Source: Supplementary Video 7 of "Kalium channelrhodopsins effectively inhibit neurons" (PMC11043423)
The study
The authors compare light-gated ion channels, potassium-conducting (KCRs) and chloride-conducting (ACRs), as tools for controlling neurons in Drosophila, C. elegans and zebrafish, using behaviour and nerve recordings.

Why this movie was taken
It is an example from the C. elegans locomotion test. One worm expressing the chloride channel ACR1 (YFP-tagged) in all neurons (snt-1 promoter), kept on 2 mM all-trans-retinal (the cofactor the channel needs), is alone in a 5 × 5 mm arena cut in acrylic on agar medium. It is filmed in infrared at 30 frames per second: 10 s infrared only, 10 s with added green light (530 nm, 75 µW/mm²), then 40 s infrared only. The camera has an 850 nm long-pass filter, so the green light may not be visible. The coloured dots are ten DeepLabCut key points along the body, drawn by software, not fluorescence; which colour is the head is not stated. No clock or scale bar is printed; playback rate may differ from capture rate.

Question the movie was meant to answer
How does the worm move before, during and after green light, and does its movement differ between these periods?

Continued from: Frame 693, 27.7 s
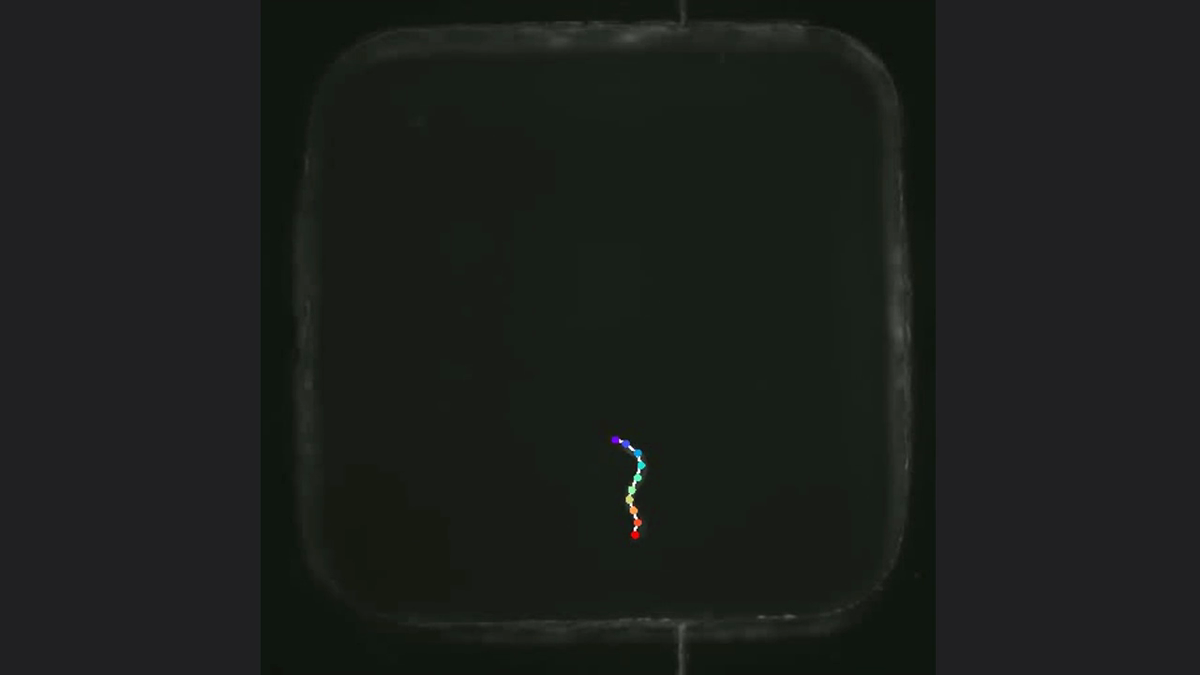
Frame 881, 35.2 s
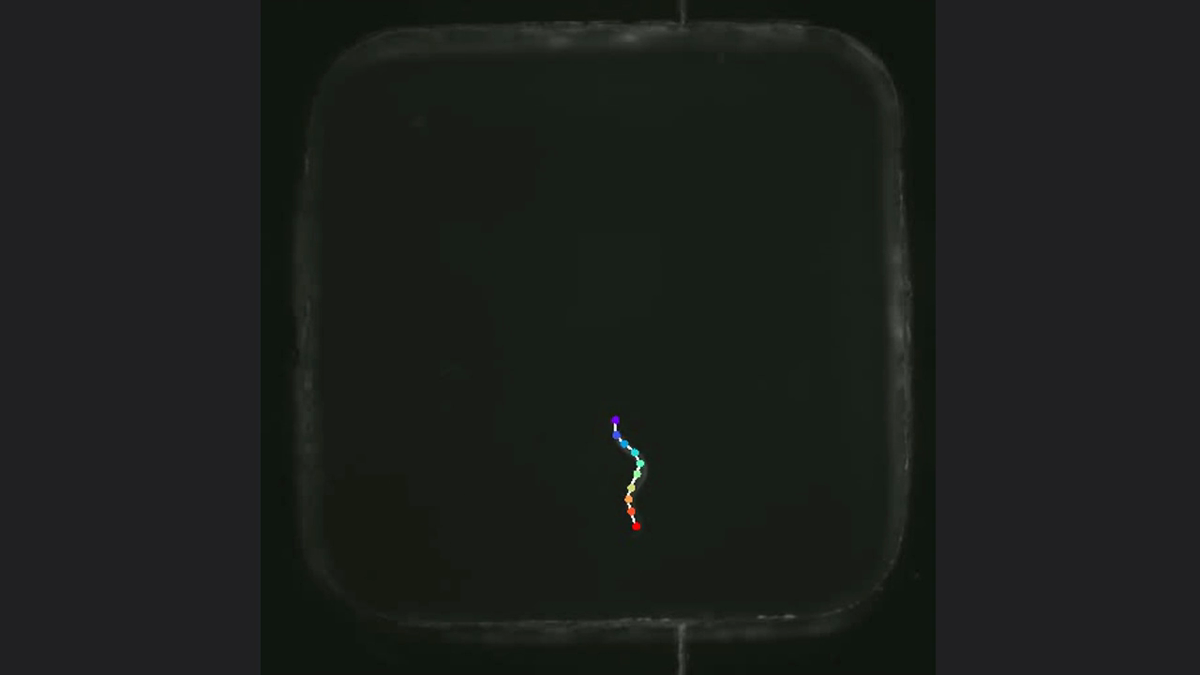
The head motor neurons have begun to alternate again, so the circuit is partly recovering about 9 to 14 s after the light ended. The leading tip unhooks by 28.9 s, wavers, and by 32.7 s has turned enough to form a new opposite bend just behind it, clearest at 34.0 s. The older front bend stays nearly fixed on the agar while the body slides through, so it now lies closer to mid-body: a forward-type wave is passing rearward again, probably carried by B-type neurons and stretch feedback.

The trailing end is drawn in by about 0.07 mm, roughly twice the pace of the preceding lull but only about a third of the baseline average, and the tip stalls after 34.0 s. The tip's larger advance, about 0.17 mm, is partly unbending.

The head bias noted at 27.7 s was therefore reversible. Such a lag could reflect slow clearance of loaded chloride or slow network recovery, but a spontaneous end to quiescence would look the same.

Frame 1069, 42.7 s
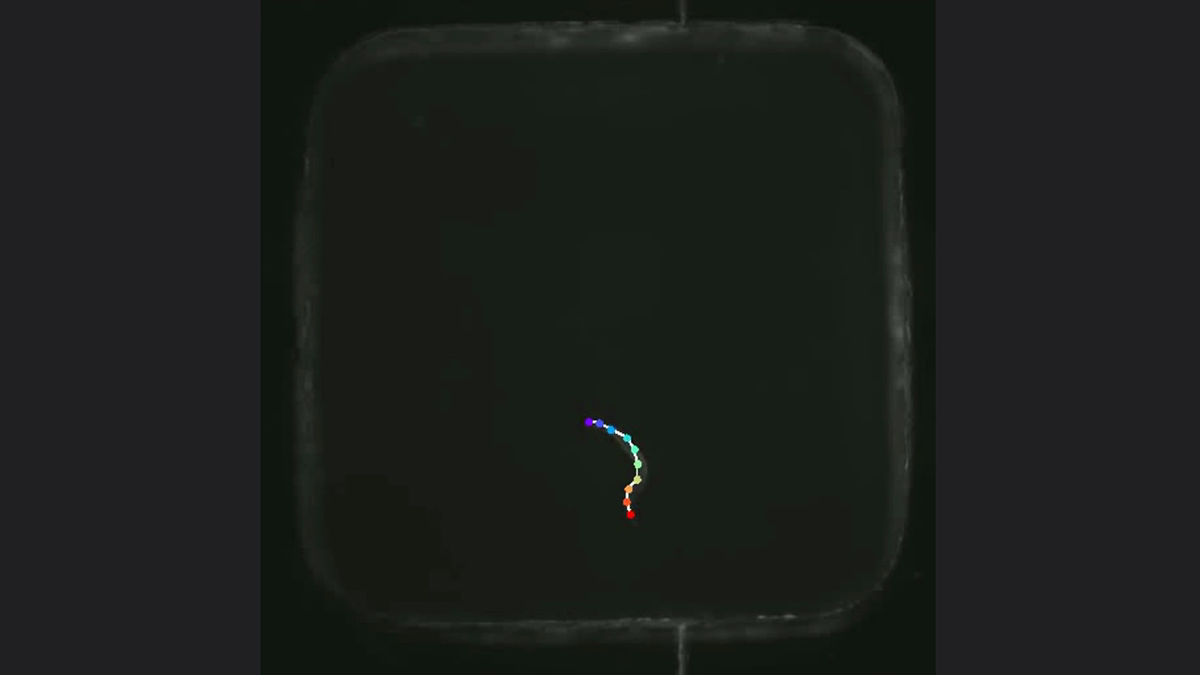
The head motor circuit completes another alternation, so recovery continues, although the full body wave is still poorly formed. The leading tip bends further toward the side it turned to earlier (36.4 s), straightens by 37.7 s, and crosses to the opposite side by 39.0 s. Between 40.2 and 41.5 s the whole front third sweeps over and then holds, joining the mid-body bend in one long curve.

The opposite bend that formed near the front in the last interval flattens out instead of travelling rearward. The head is probably oscillating while coupling to the B-type neurons behind remains weak, or the worm is simply making a steering turn. The mid-body bend still slips toward the trailing end, which is drawn in by about 0.1 mm, mostly by 37.7 s. That is faster than the last interval and about half the baseline average.

This graded return fits slow recovery of network activity after ACR1 closure, but a pause-and-go pattern also occurred before light.

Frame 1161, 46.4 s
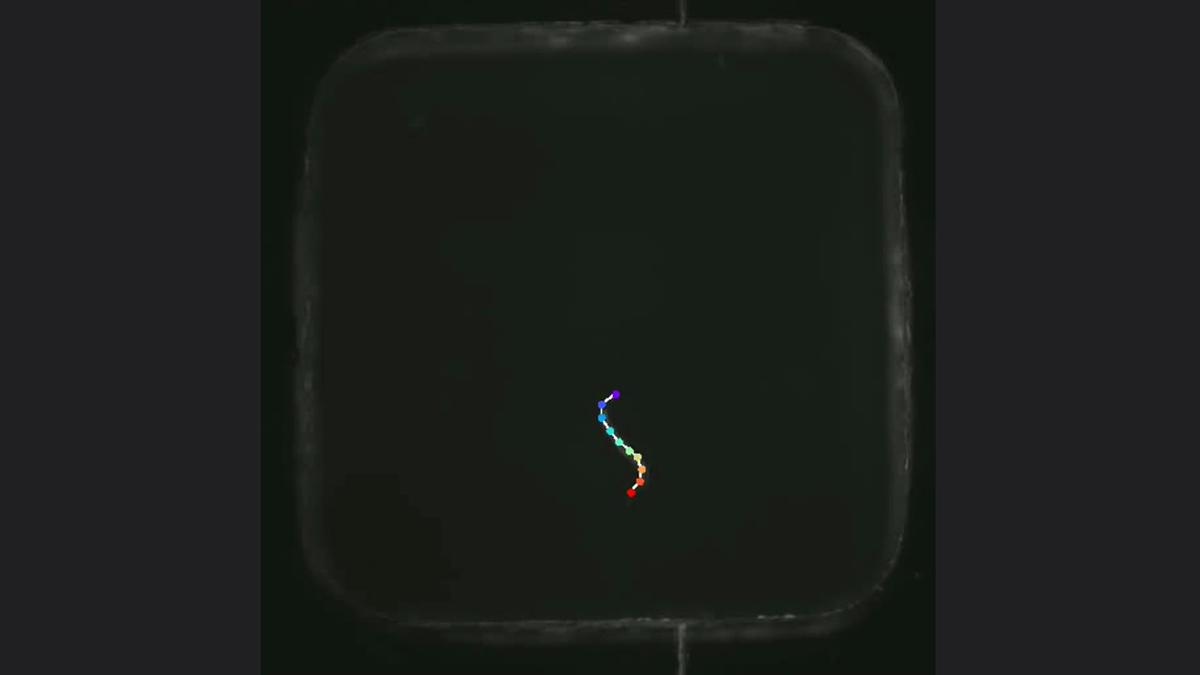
The worm's motor circuit now produces a complete forward-type wave, the clearest crawling since the light ended. The leading tip starts to turn by 43.3 s, forms an opposite front bend by 44.6 s, and hooks further by 45.8 s. Meanwhile the older mid-body bend stays almost fixed on the agar as the body slides through it, so it now lies near the trailing end and the body forms a full S.

The trailing end is drawn in by about 0.18 mm, speeding up after 44.6 s. This is about 1.6 times the baseline average pace and matches the fastest early crawling. Head motor neurons are probably alternating in step with the B-type wave, so any weak head–body coupling suggested at 42.7 s was temporary.

About 26 s after light-off, ACR1's inhibition appears reversible, with no sign here of lasting damage. Slow chloride clearance or network recovery could explain the delay, but a spontaneous active bout could look the same.

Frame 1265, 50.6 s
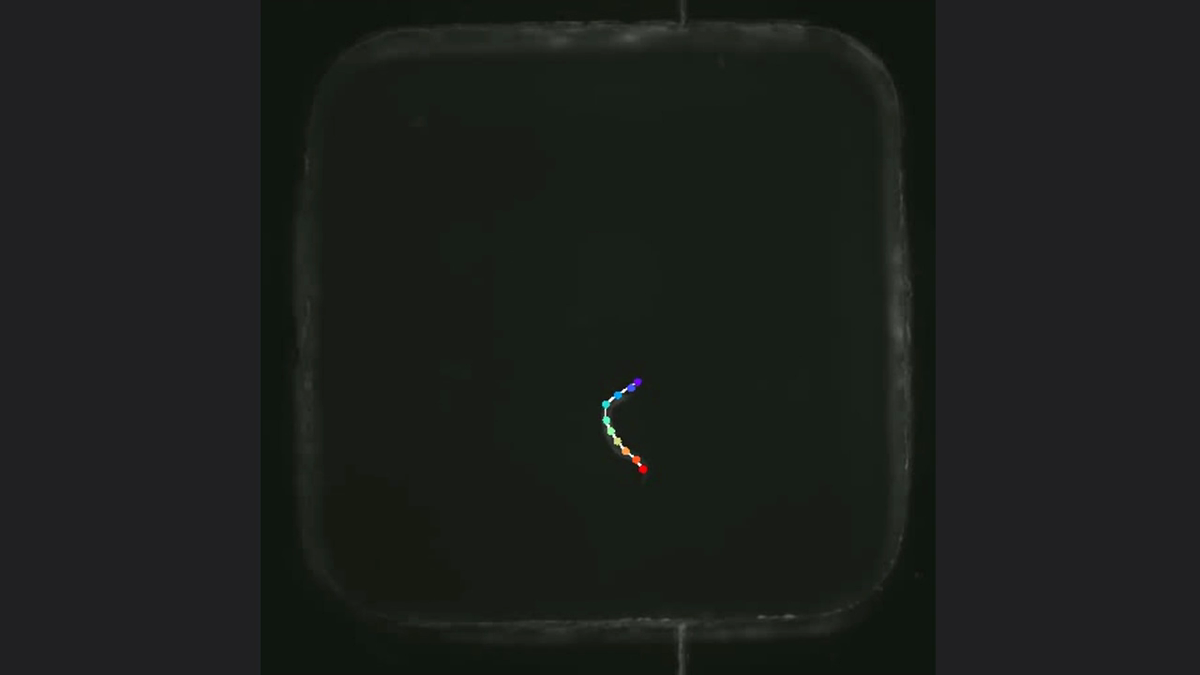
The worm's motor circuit keeps up the recovered forward crawl, so the active bout now spans most of about 7 s instead of being a single stroke. The trailing end is drawn in by about 0.22 mm, at a pace similar to the last interval and about 1.7 times the baseline average, with its fastest step around 49.2–49.9 s. The rear bend runs off the trailing end by 49.9 s. The front bend stays almost fixed on the agar as the body slides through it and now lies toward mid-body, leaving a single C-shaped curve.

The leading tip makes small swings, curls further inward by 49.2 s, then straightens and advances without yet forming an opposite bend. Head motor neurons are probably starting to release that bias while B-type neurons finish passing the old wave rearward.

At about 30 s after light-off, this strengthens the case for reversible inhibition. Exceeding baseline could reflect post-inhibitory facilitation, but in one sluggish animal a spontaneous active bout is equally plausible.

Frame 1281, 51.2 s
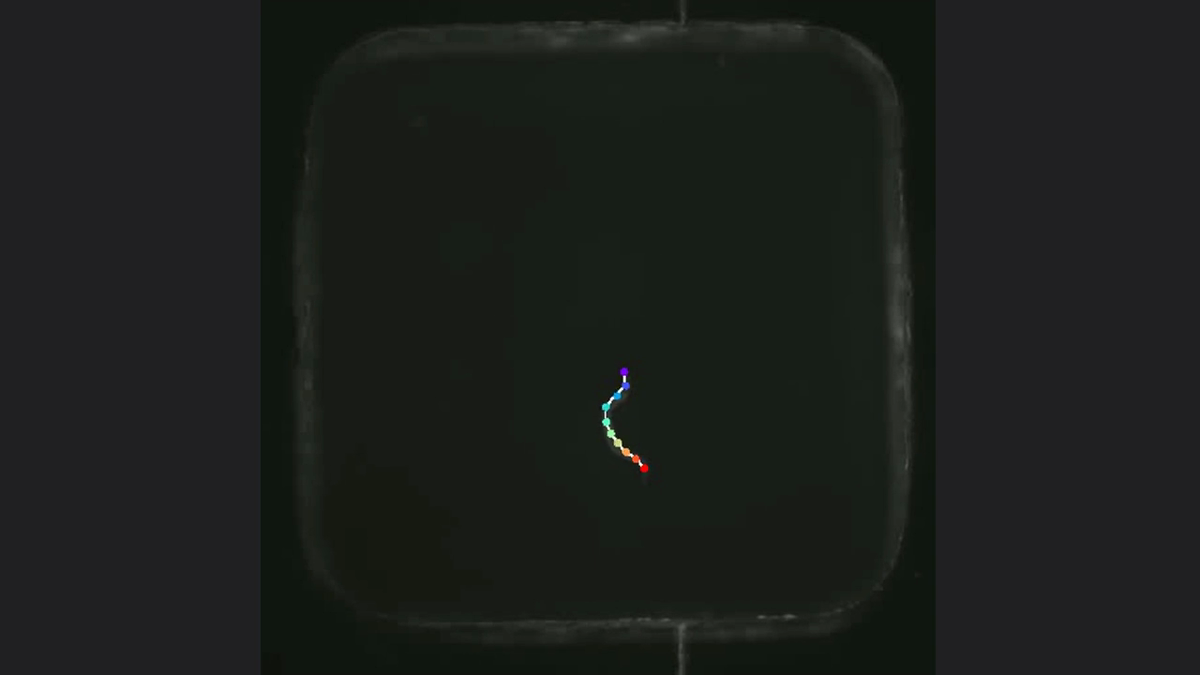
The head motor neurons now swap sides. The leading tip, held toward one side at 50.6 s, swings across by about 0.14 mm, mostly between 50.8 and 51.0 s, then roughly holds. This starts the opposite bend that had not yet formed at 50.6 s. The swing stays local: the body just behind the tip barely moves and the mid-body C keeps its shape, so the new bend has not yet spread rearward. The head neurons probably relaxed one set of neck muscles while contracting the other, with B-type neurons yet to pass the bend on. Part of the tip's displacement may be tracking error, because the front key points were crowded and then spread apart.

The trailing end moves no more than about 0.01 mm, against roughly 0.03 mm expected at the last interval's pace, so forward sliding may have paused briefly. Still, 0.6 s is too short to call the active bout over. About 31 s after light-off, renewed head alternation fits reversible ACR1 inhibition, though similar swings occurred at baseline.

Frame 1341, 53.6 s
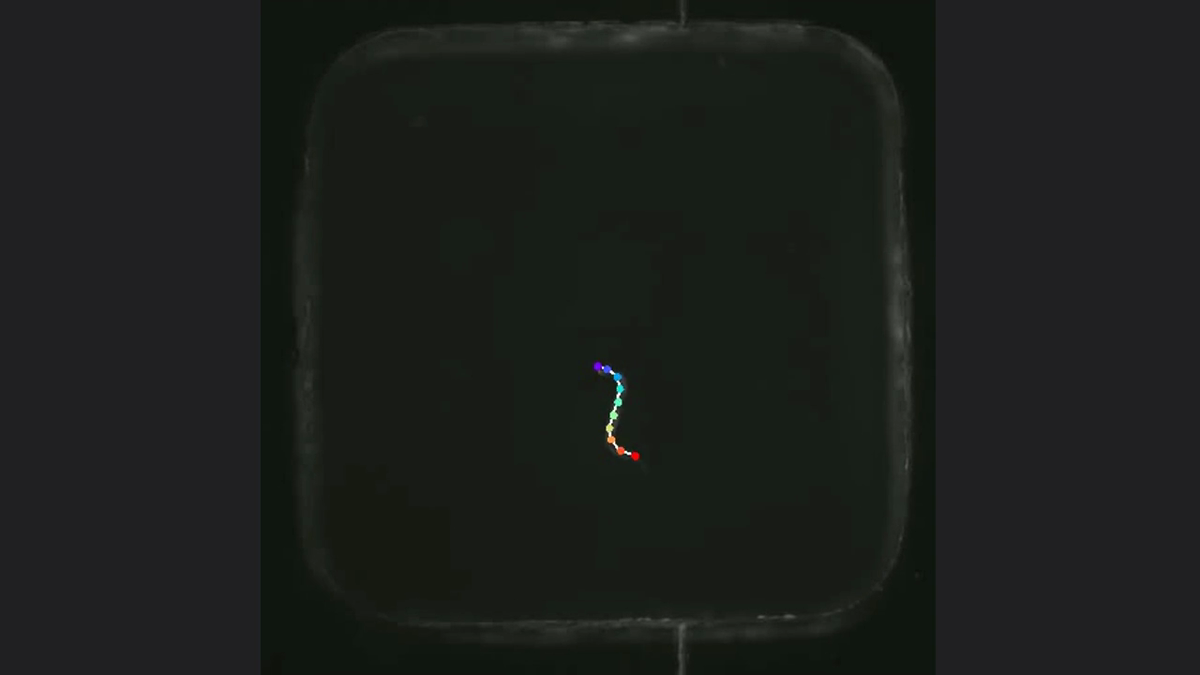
The worm's motor circuit spreads the newly started head bend along the body, so forward crawling resumes after a pause of less than about 1 s. The leading tip and trailing end hold until about 52.0 s. The tip then swings further to the new side by 52.4 s and hooks there by 53.2 s, and an opposite bend forms behind it. The older mid-body C passes rearward into the last third, leaving a full S. Head motor neurons probably set the new bias, with B-type neurons and stretch feedback carrying it backward.

The trailing end is drawn in by about 0.13 mm, nearly all after 52.0 s and fastest after 52.8 s, a pace about twice the baseline average. The old bend moves back along the body further than the body advances, suggesting reshaping or some slip instead of perfect grip.

The stall at 51.2 s was therefore not the end of the active bout. About 34 s after light-off, coordinated waves again fit reversible ACR1 inhibition, though spontaneous activity could still explain the extra speed.

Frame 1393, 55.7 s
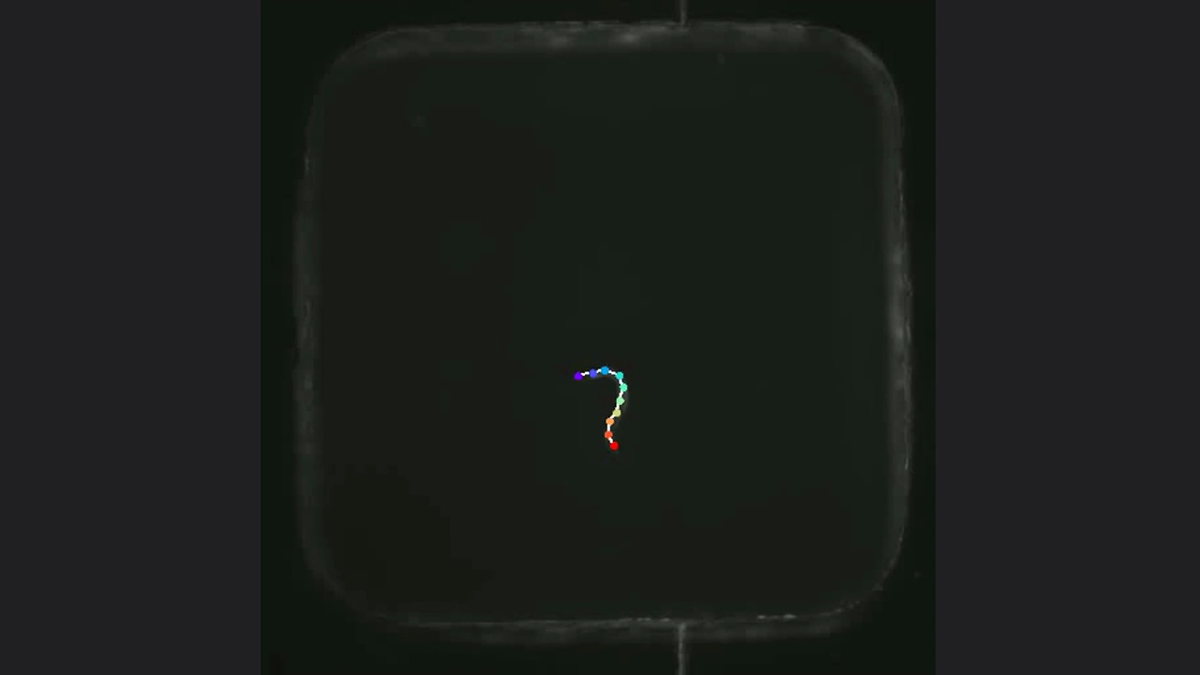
The worm's motor circuit keeps driving the forward wave, with the strongest crawling seen so far. Both main bends stay nearly fixed on the agar as the body slides through them, so the front bend now lies further back along the body and the older one has almost reached the tail. Grip looks better than in the last interval, and B-type neurons with stretch feedback are probably passing the bends rearward in good order.

The trailing end covers about 0.2 mm, about three times the baseline average pace and fastest after 55.0 s. Part of this is the tail swinging as its hook unwinds, but the leading tip moves about 0.18 mm, so the whole body is travelling. The tip first turns further to the same side, then advances without swapping, so the head motor neurons probably still hold that bias.

About 36 s after light-off, this again supports reversible ACR1 inhibition, while the excess over baseline could be post-inhibitory facilitation or a spontaneous active bout.

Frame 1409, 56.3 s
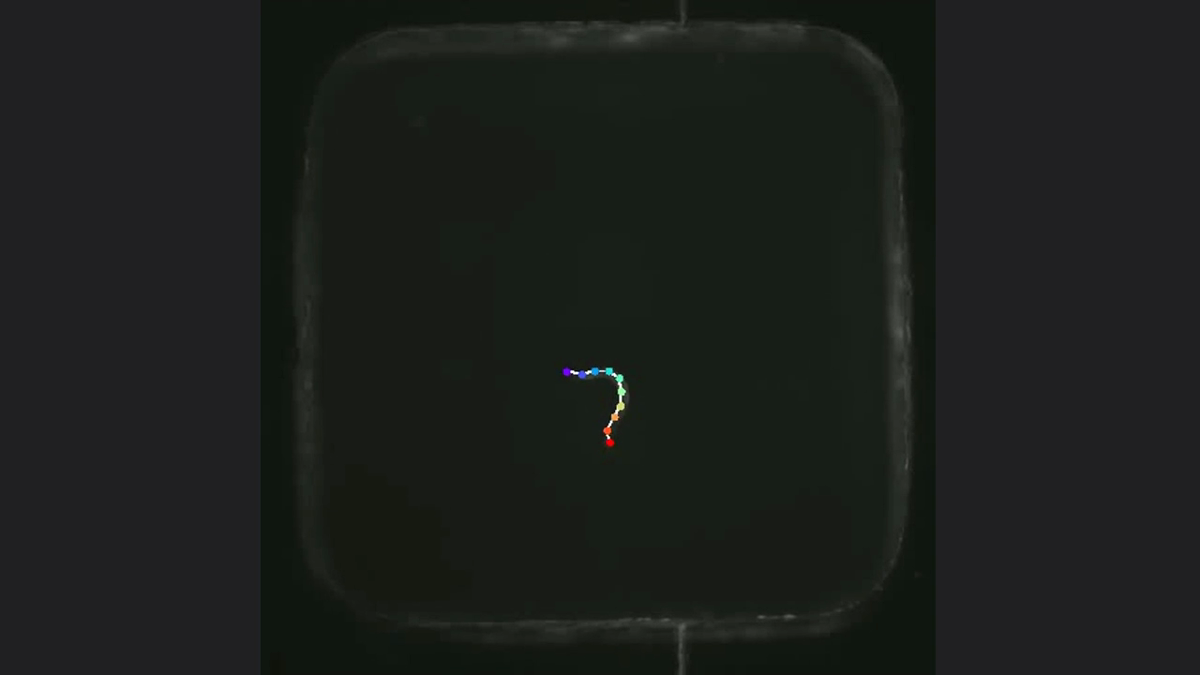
The worm's motor circuit continues the forward crawl, and the head motor neurons are probably beginning to release the bias they held through the last interval. The leading tip advances about 0.1 mm, fastest before 55.9 s. As it goes, it turns from pointing slightly into the front bend to slightly away from it, so a very shallow opposite bend appears just behind it. This is close to tracking error, because some key points now sit off the body, so it is at most an early swap of sides.

The front bend stays nearly fixed on the agar as the body slides through it, while the rear bend has almost run off the tail, as expected if B-type neurons are still passing the wave rearward. The trailing end is drawn in by about 0.05 mm, nearly three times the baseline pace and only a little slower than in the last interval. About 36 s after light-off, the active bout persists, adding little to separate recovery from spontaneous activity.

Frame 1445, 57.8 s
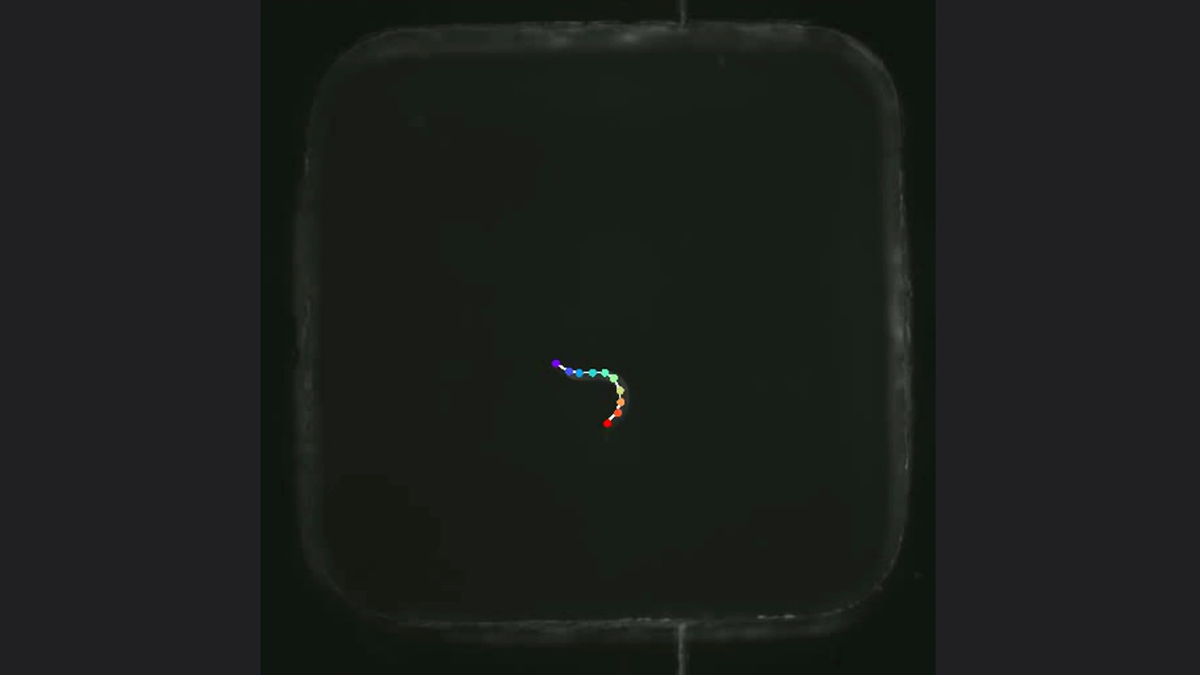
The head motor neurons have now swapped sides, confirming the tentative change seen at 56.3 s, while the body completes the old wave. The leading tip advances about 0.04 mm by 56.7 s, halts briefly, then turns outward by 57.3 s and slows, giving a clear opposite bend just behind it. Opposing neck muscles have probably exchanged activity. The main bend stays nearly fixed on the agar as the body slides through it, and the old rear bend runs off the tail by 57.0 s, consistent with B-type neurons still passing bends rearward.

The tail key point advances about 0.16 mm, more than the tip's 0.11 mm. It probably slipped forward, because a faint stretch of tail seems to extend beyond it, so true travel is likely nearer 0.1 mm, still about twice the baseline pace. Sliding slows after 57.3 s to little more than the baseline average, perhaps a lull between strokes like that at 51.2 s. Nearly 38 s after light-off, head alternation and body waves still work together, as reversible ACR1 inhibition predicts, but spontaneous activity is not excluded.

